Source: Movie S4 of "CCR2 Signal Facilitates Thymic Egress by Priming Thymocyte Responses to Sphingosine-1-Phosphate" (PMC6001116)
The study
The authors ask whether the chemokine receptor CCR2 has a role in the exit of mature T cells from the mouse thymus, comparing wild-type and Ccr2 knockout mice. The ligand of CCR2 is CCL2; sphingosine-1-phosphate (S1P) is a known attractant for thymocytes leaving the thymus.

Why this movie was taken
It is one of four conditions of a two-dimensional migration assay (no chemokine, CCL2, S1P, S1P plus CCL2). This one is S1P without CCL2. Sorted mature CD4 single-positive thymocytes (CD69-negative, Qa-2-positive, "SP4") lie mixed on a fibronectin-coated glass dish. Red: wild-type cells; green: Ccr2 knockout cells. The colours are cell-labelling dyes (TAMRA and CFSE) that only mark which cell is which. S1P is delivered from a capillary at one fixed spot; its position relative to the frame is not stated. Single panel, confocal, one frame every 20 s for 20 min, clock at top right. No scale given. The condition is known from file number and caption, not from a label in the frames.

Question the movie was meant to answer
How do wild-type and Ccr2 knockout cells move when S1P is applied at one spot, and do the two differ?

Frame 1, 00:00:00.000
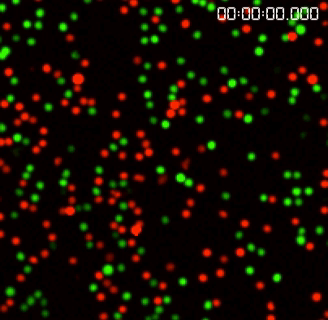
These are mature CD4 thymocytes at the stage when they normally leave the thymus. Having lost CD69, which holds S1PR1 inside the cell, they should carry that receptor on their surface and sense S1P, which in the animal is low in thymic tissue and high in blood. S1PR1 and CCR2 both signal through Gi proteins, which can polarise actin so that a cell forms a leading edge and crawls; fibronectin offers its integrins a foothold. Wild-type and Ccr2 knockout cells share one dish, so both meet the same S1P source, and each is a control for the other. Because no CCL2 is added, the test is whether the S1P response itself needs CCR2; similar behaviour would suggest that it does not.

At time zero the cells look largely unpolarised. Nearly all of both genotypes are round, as resting lymphocytes are, and they lie intermingled, singly or in small groups, with no focus of accumulation that would betray the source. A few dim wild-type cells near the centre are elongated and may already be crawling, though one frame cannot show movement. Brightness reflects dye load and focal depth, not receptor activity.

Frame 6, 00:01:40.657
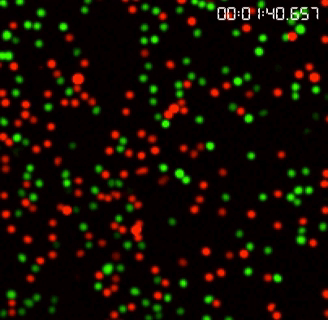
Many cells of both genotypes have shifted, up to about one cell diameter or slightly more, mostly in the same general direction, while others, sometimes their close neighbours, stay put. Wild-type cells already take part more often: about two-thirds of them, against just over half of the Ccr2 knockouts, have moved more than a quarter of a diameter. The movers are mostly round and unpolarised, and they go singly without gathering anywhere. A shared heading could be an early pull toward S1P, but slow fluid drift from the capillary, carrying loosely attached cells past firmly adherent ones, would look much the same. The heading alone therefore does not show chemotaxis, and the knockout cells among the movers show that this displacement does not require CCR2, even if fewer of them join it.

A few wild-type cells look truly motile. Of the elongated cells suspected earlier, one changes shape as it advances, another reshapes and reorients almost in place, and a previously round cell stretches, moves and rounds up again. Such cycles fit actin-driven protrusion and contraction, probably with only brief integrin grip, but these cells are too few to compare genotypes.

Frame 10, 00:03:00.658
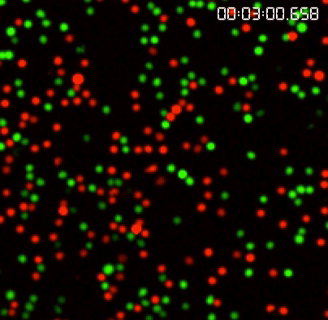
The shared drift persists: over these 80 s many round cells of both genotypes advance steadily by about two-thirds to one cell diameter, along the same heading. Their paths run roughly parallel rather than converging, which fits a distant source or fluid flow alike, and adherent neighbours still hardly move. The genotypes differ in how many cells join: nearly three-quarters of wild-type cells shift by more than a quarter of a diameter, but only about half of the Ccr2 knockouts. Loss of CCR2 is therefore compatible with displacement but goes with fewer mobile cells, whether through a weaker S1P response or a firmer grip.

Shape separates active cells better. The elongated wild-type cell now tapers to a trailing tail behind a broader front facing the common heading, as expected if myosin retracts its rear. It gains about 1.2 diameters, nearly twice the typical mover, so crawling may add to its drift, although a few round cells almost match it. Its dim wild-type neighbour keeps reshaping almost in place, and a bright wild-type cell farther away slips backward as it pivots around its companion, so local forces, probably adhesion or crawling, can oppose the drift. One dim knockout cell also becomes irregular, hinting at protrusion, but one cell is not enough to compare genotypes.

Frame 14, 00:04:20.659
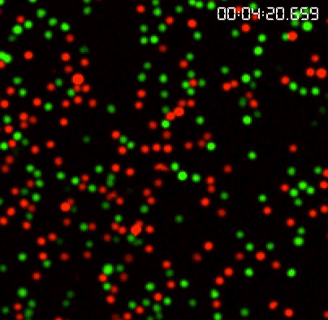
The drift goes on, and the genotypes remain separated. Over these 80 s most wild-type cells advance roughly two-thirds to one cell diameter along the common heading, whereas nearly half of the Ccr2 knockout cells, often right beside the movers, barely shift. Some knockout cells still move as far as any wild-type cell, so CCR2 is not essential for displacement. Flow alone should carry equally loose cells of both genotypes alike, so the imbalance suggests a difference in S1P response or in adhesion, though an effect of the dyes remains possible.

The elongated wild-type cell shortens, then re-extends with a thin process ahead of its body, so its earlier front-to-tail polarity was not stable, yet it again covers more than a diameter. Its dim neighbour rounds up and slips slightly back. Two touching knockout cells pivot about a quarter turn while staying in contact, and another flattens against its neighbour, which hints that knockout cells can still change shape.

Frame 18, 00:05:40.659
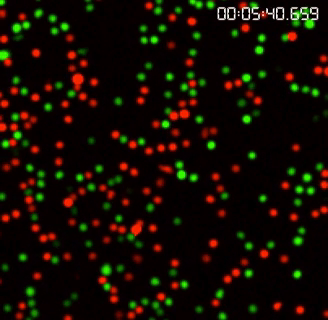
The genotype imbalance persists, and it looks mainly like a difference in how many cells move. Most wild-type cells advance again, typically by half to one cell diameter along the common heading, whereas roughly half of the Ccr2 knockout cells stay almost fixed. The fastest knockouts keep pace with wild-type movers, though the typical mobile knockout covers a little less. This fits a larger firmly held fraction among knockouts, probably through integrins on fibronectin, or fewer responding cells, better than uniformly weaker pull by S1P. In one mixed group, a wild-type and a knockout cell advance together about one diameter while one of each stays put, as expected if release from the substrate decides who travels. Drift thus remains a strong alternative to chemotaxis.

The elongated wild-type cell straightens into a slanted rod but advances no faster than round cells. Two dim knockout cells flatten and lengthen, strengthening the hint that shape change survives without CCR2, while a touching knockout pair swivels and begins to separate.

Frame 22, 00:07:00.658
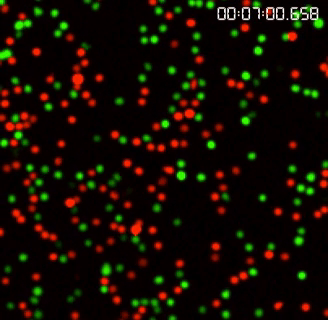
Cells of both genotypes are still displaced along the common heading, and the imbalance remains: most wild-type cells shift, typically by half a diameter or slightly more, while nearly half of the Ccr2 knockout cells hardly move. The knockout movers lag slightly, at just under half a diameter, but not uniformly. One steadily covers nearly a diameter away from a fixed knockout neighbour, so CCR2 loss probably shifts the balance between held and mobile cells rather than abolishing movement. Nothing yet separates S1P attraction from drift acting on cells with different grip, and the paths still do not converge.

The elongated wild-type cell gives a clear crawling step: it stretches with a broad front and thin trailing tail, then shortens as the tail is drawn in, as expected of myosin contraction and rear detachment. Its net gain is only about a third of a diameter, ending near a held knockout pair. Elsewhere, one wild-type cell slips slightly backward toward a neighbour, which uniform drift alone would not produce.

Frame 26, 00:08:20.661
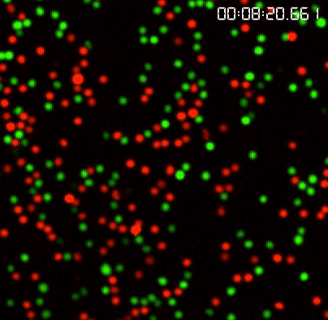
Cells of both genotypes keep travelling along the common heading, and wild-type cells still take part more consistently. Most wild-type cells gain about half a diameter and some a full one, while many Ccr2 knockout cells stay fixed and others match the fastest wild-type cells. One wild-type cell leaves a touching knockout partner behind, whereas a round wild-type pair advances a full diameter in step, most of it in the last 40 s. Such matched travel without polarisation looks more like shared transport or mutual attachment than independent crawling.

Yet a dim knockout cell moves steadily about one diameter obliquely backward, which uniform drift cannot explain. It probably crawls, suggesting that motility survives without CCR2, although not that it follows S1P.

The elongated wild-type cell pivots and shortens with almost no net gain, so its crawling step was not sustained. Two other wild-type cells lengthen across the heading while staying in place: their cytoskeleton is probably active, but protrusion is not turned into directed travel.

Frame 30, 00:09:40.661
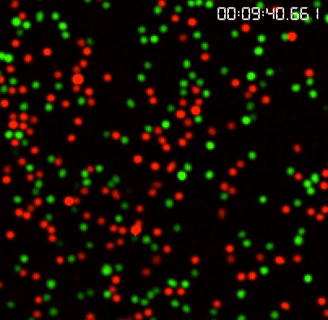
Cells of both genotypes travel about as far as before, and the knockout deficit holds but is patchy. About 70% of wild-type cells but only about half of Ccr2 knockouts shift by more than a quarter of a diameter. In one part of the field many knockouts take part, covering about one diameter and matching nearby wild-type cells. Elsewhere most knockout cells stay fixed, and several wild-type cells among them gain little. So local grip on fibronectin, or uneven flow or S1P, probably also decides who moves. The heading that mobile cells share has also swung by roughly 20° since the first minutes, in both genotypes, while held cells keep their places. A gradual turn common to all fits a changing flow, or a shifting S1P gradient, rather than cells steering independently.

Release can be abrupt. One dim knockout cell leaves a stationary knockout neighbour and travels more than a diameter, about half of it in the last 20 s, as expected when a weakening bond gives way. A touching knockout pair advances about one diameter together, which again resembles shared transport.

Shape change still does not ensure travel. One dim wild-type cell stretches into a rod and shortens almost in place, while a knockout cell becomes oval after advancing, so its cytoskeleton can probably deform without CCR2.

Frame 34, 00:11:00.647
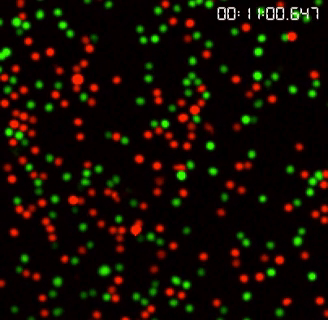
Cells of both genotypes keep advancing along the common heading, and Ccr2 knockout cells remain divided into movers and holders. Several knockout cells gain about one diameter, matching the faster wild-type cells, while others, some right beside movers, have not budged. Some wild-type cells stay fixed too, so local grip still looks like part of what decides who travels.

The elongated wild-type cell swings its long axis toward the heading and gains about one diameter, its best progress since it slowed beside the knockout pair, ending pressed lengthwise against the larger, fixed knockout of that pair. The smaller knockout creeps forward by less than half a diameter. The wild-type cell probably crawls here, but drift could also carry it along. A dim wild-type cell gives cleaner evidence of crawling: it narrows, with a thin tail on the downstream side, and creeps about a third of a diameter against the drift. Active motility therefore need not follow the shared heading.

One knockout cell stays oval while travelling a diameter, then rounds up, which strengthens the hint that shape change and displacement can coincide without CCR2. No convergence on a source appears.

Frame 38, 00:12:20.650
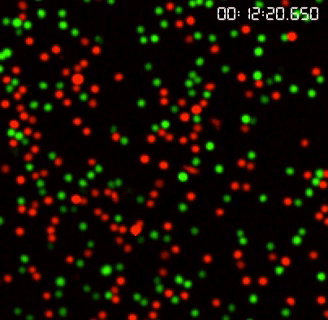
Directed travel continues in both genotypes, and the clearest new behaviour is a wild-type cell working past an obstacle. The elongated cell pressed against the knockout pair tilts, slips between them and re-extends beyond, gaining about 1.4 diameters, its largest step so far. The larger knockout hardly moves, but the smaller one shifts by about 0.8 diameter obliquely forward, so the gap widens as the cell goes through. The wild-type cell may push its neighbour aside, or the neighbour's own displacement may open the way. Such reshaping in a narrow gap points to actin-driven crawling, although drift may assist.

Active shape change still does not guarantee progress. Another wild-type cell stretches for about a minute, then rounds up with no forward gain. The dim cell that crept against the drift now reshapes and moves about one diameter obliquely with it, so its backward heading was not stable. Another wild-type cell slips backward about a third of a diameter.

Many Ccr2 knockout cells cover most of a diameter or more, matching wild-type movers, while others stay fixed. Their continued split supports variable grip or responsiveness rather than a strict CCR2 requirement. Paths still do not converge, so S1P chemotaxis remains unproven.

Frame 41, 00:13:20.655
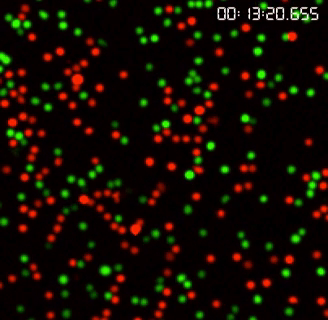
Cells of both genotypes keep moving along the common heading: most wild-type cells gain a third to just over a half of a diameter, and knockouts remain split between fixed cells and movers that match them. Holding looks reversible and local. In a wild-type column, two cells advance about two-thirds of a diameter while the third stays put, so genotype alone does not set grip.

The elongated wild-type cell gains roughly three-quarters of a diameter and shortens, as expected when its rear retracts. A bright Ccr2 knockout cell beside it, probably one of the pair it squeezed past, now advances equally far while remaining round. Their shared pace means drift could account for much of this step.

At the downstream edge, touching knockout cells in a mixed group shift back by nearly half a diameter, perhaps through crawling, mutual pulling or uneven flow. Two dim wild-type cells reshape with little or no forward gain, and no convergence appears.

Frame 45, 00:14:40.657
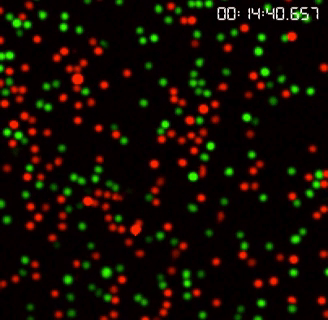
Cells of both genotypes keep advancing along the common heading, but the travellers are now crowding up behind held cells. Beside the central cluster, two cells in a loose wild-type row gain just over half a diameter while the third barely moves, so the row closes up and buckles. Elsewhere, knockout cells close in on fixed knockout neighbours. This local crowding needs only mobile cells meeting better-anchored ones, and is no evidence of a S1P source there.

Most wild-type cells gain half to one diameter, while knockouts remain split. One knockout cell gains about three-quarters of a diameter as its wild-type neighbour slips slightly back, so CCR2 does not dictate who moves.

One dim wild-type cell stretches forward about half a diameter, then returns to its starting place, probably because protrusion failed against firm rear adhesion. The elongated wild-type cell turns its long axis across the heading, yet gains about half a diameter, nearly matched by the round knockout beside it. This again favours shared transport over steered crawling.

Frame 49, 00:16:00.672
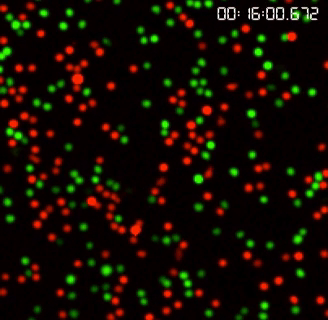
Cells of both genotypes keep travelling along the common heading, and two wild-type cells show that shape and travel can be coupled or uncoupled. One, round at first, advances just over a diameter at a fairly steady pace and stretches along the heading in the last 40 s without speeding up, so its protrusion, if actin-driven, added no visible speed. A dimmer neighbour stretches across the heading, turns irregular and still gains about three-quarters of a diameter.

The long-followed elongated wild-type cell re-extends a thin process forward from a broader body. Yet it gains only about three-quarters of a diameter, matched again by the round Ccr2 knockout beside it, so its protrusion too adds little visible speed.

Most wild-type movers gain half to one diameter. Knockouts remain split: one leaves a fixed knockout neighbour by over half a diameter, while another closes on a slow one, extending the local crowding. Some wild-type cells also stay fixed. Local grip therefore still competes with S1P responsiveness as the explanation, and the paths do not converge.

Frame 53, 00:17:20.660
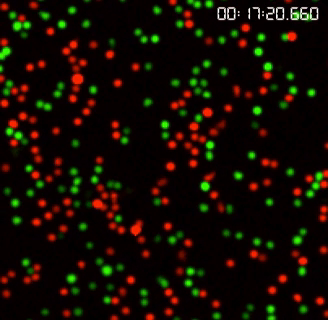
Cells of both genotypes still travel along the common heading, but the long-followed elongated wild-type cell now parts from the bright Ccr2 knockout that had matched its pace. The round knockout moves about one diameter obliquely forward, while the wild-type cell stretches and swings its long axis toward the heading with almost no forward gain. Their earlier match was therefore not lasting coupling; the wild-type cell is probably gripping fibronectin while it reshapes, whereas drift could carry the round one.

Grip or responsiveness also varies within a genotype: in a column of three knockouts, the outer two advance about three-quarters of a diameter and the middle one stays fixed. Most wild-type cells gain half to just over one diameter, some in step as pairs.

Another knockout lengthens as it moves past a wild-type neighbour, strengthening the evidence that deformation survives without CCR2. One wild-type cell rounds up, then stretches across the heading in the last 20 s. Paths still do not converge.

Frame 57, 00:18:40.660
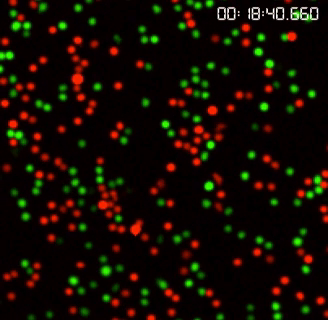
Cells of both genotypes keep moving along the common heading, and knockouts remain split. Most wild-type cells gain about half to one diameter. Several Ccr2 knockouts match them, including a touching pair that advances together, while others stay fixed. One wild-type cell closes on a stationary knockout, extending the crowding behind held cells.

The clearest active behaviour is an elongated wild-type cell beside a large bright knockout: its long axis swings by roughly a right angle while it gains nearly a diameter, about twice its round neighbour's gain. This favours active crawling, probably with drift helping. By contrast, a dimmer wild-type cell stretches along the heading and then compacts with no forward gain, and the cell that had stretched across the heading rounds up within 20 s almost in place.

One knockout swings abruptly backward by about half a diameter around a nearly fixed knockout partner. Local adhesion or crawling can therefore oppose the drift without CCR2. Paths still show no convergence, so S1P attraction remains unproven.

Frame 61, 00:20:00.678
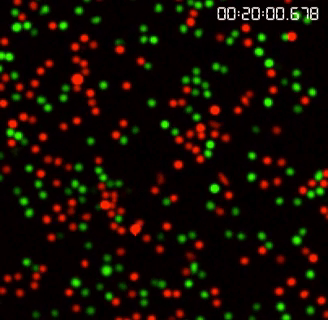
Cells of both genotypes keep their shared displacement to the end: most wild-type cells gain about half to one diameter, and many Ccr2 knockouts match them while others stay fixed. Active motility stands out where a dim, elongated wild-type cell in the central cluster creeps more than half a diameter against the heading as its round wild-type neighbour advances, so drift alone cannot explain both. Another wild-type cell closes on a held partner and stretches across the heading in the last 40 s.

The elongated wild-type cell beside the large bright knockout shortens and re-extends, but gains no more than that round knockout, so its earlier speed advantage was not sustained.

Over 20 minutes, knockouts moved without CCR2 in the presence of S1P, but fewer did. Nearly three-quarters of wild-type cells travelled steadily against about half of the knockouts, and mobile knockouts were only slightly slower, at about 0.5 against 0.6 diameter per 80 s. CCR2 loss thus goes mainly with more held cells. Without convergence, S1P attraction is still not separated from drift and grip.

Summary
Mature SP4 thymocytes should carry S1PR1, which polarises actin and clusters integrins when it binds S1P (PMC5733215), while integrins grip fibronectin. Travel therefore depends on both guidance and grip. At time zero most cells of both genotypes were round and scattered. By 01:40 many were moving along one common heading, and movers continued to 20:00 at roughly half a cell diameter or slightly more per 80 s, on fairly straight, parallel paths. The heading itself swung by about 20° in the first 10 minutes, alike in both genotypes. From the first interval more wild-type cells travelled: over the movie nearly three-quarters of them moved steadily, against about half of the Ccr2 knockouts, whose movers were only slightly slower. The gap varied with place, and one part of the field had mobile knockouts throughout. By 14:40 travellers were crowding locally against held cells, and mixed clusters remained at 20:00. Most travellers stayed round, but a few wild-type cells stretched and retracted. One slipped between two knockouts by 12:20, and another crept against the heading by 20:00. Some knockouts also changed shape or moved backward. Paths never converged on a visible source.

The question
The movie answers partly. With S1P applied, both genotypes move along the same heading, and the fastest knockouts match wild-type cells, so displacement does not require CCR2. But the genotypes differ in how many cells move, already by 03:00 and most clearly around 05:40; compare 01:40, 05:40, 11:00 and 20:00. In the study's no-chemokine movie, cells of both genotypes wander on winding paths with a slow drift of about 0.1 diameter per 80 s in another direction, and knockouts are not held more often. So neither baseline grip nor the dyes readily explain the deficit, though each condition is one dish and the dyes were not swapped there either. With S1P plus CCL2 both genotypes travel straighter and faster, and still a few more knockouts stay held. How CCR2 could matter without added CCL2 is open; the cells may supply some ligand, or knockouts may differ in S1P response or adhesion. Chemotaxis itself is not shown. The source position is unknown, paths run parallel, most movers are round, and the no-chemokine dish may have lacked the capillary, so capillary flow with uneven grip remains possible. A capillary without S1P is the missing control.

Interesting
First, holding is reversible. A bright knockout near the centre stays almost fixed until about 12:20, then starts to travel within the next minute, just as the wild-type cell squeezes past it, and is well displaced by 20:00. Integrin bonds may weaken, or a push from the passing cell may free it. I am confident of the switch, not the cause. Integrin blockade, or imaging adhesion by interference reflection, could test it.

Second, shape change and travel are often uncoupled: round cells cover several diameters, while some elongated cells reshape almost in place. Round cells may be carried passively, while elongated cells protrude without productive traction. I am fairly confident of the pattern. Co-plated inert beads, actin inhibition and pertussis toxin would separate drift, crawling and Gi signalling.

Third, moving cells gather against held ones, regardless of genotype, by 14:40 and 20:00, though averaged over the field the crowding rises only modestly. Simple obstruction is likeliest, with adhesion between cells possible; I am moderately sure. Varying cell density, or blocking LFA-1 and ICAM-1, could distinguish them.

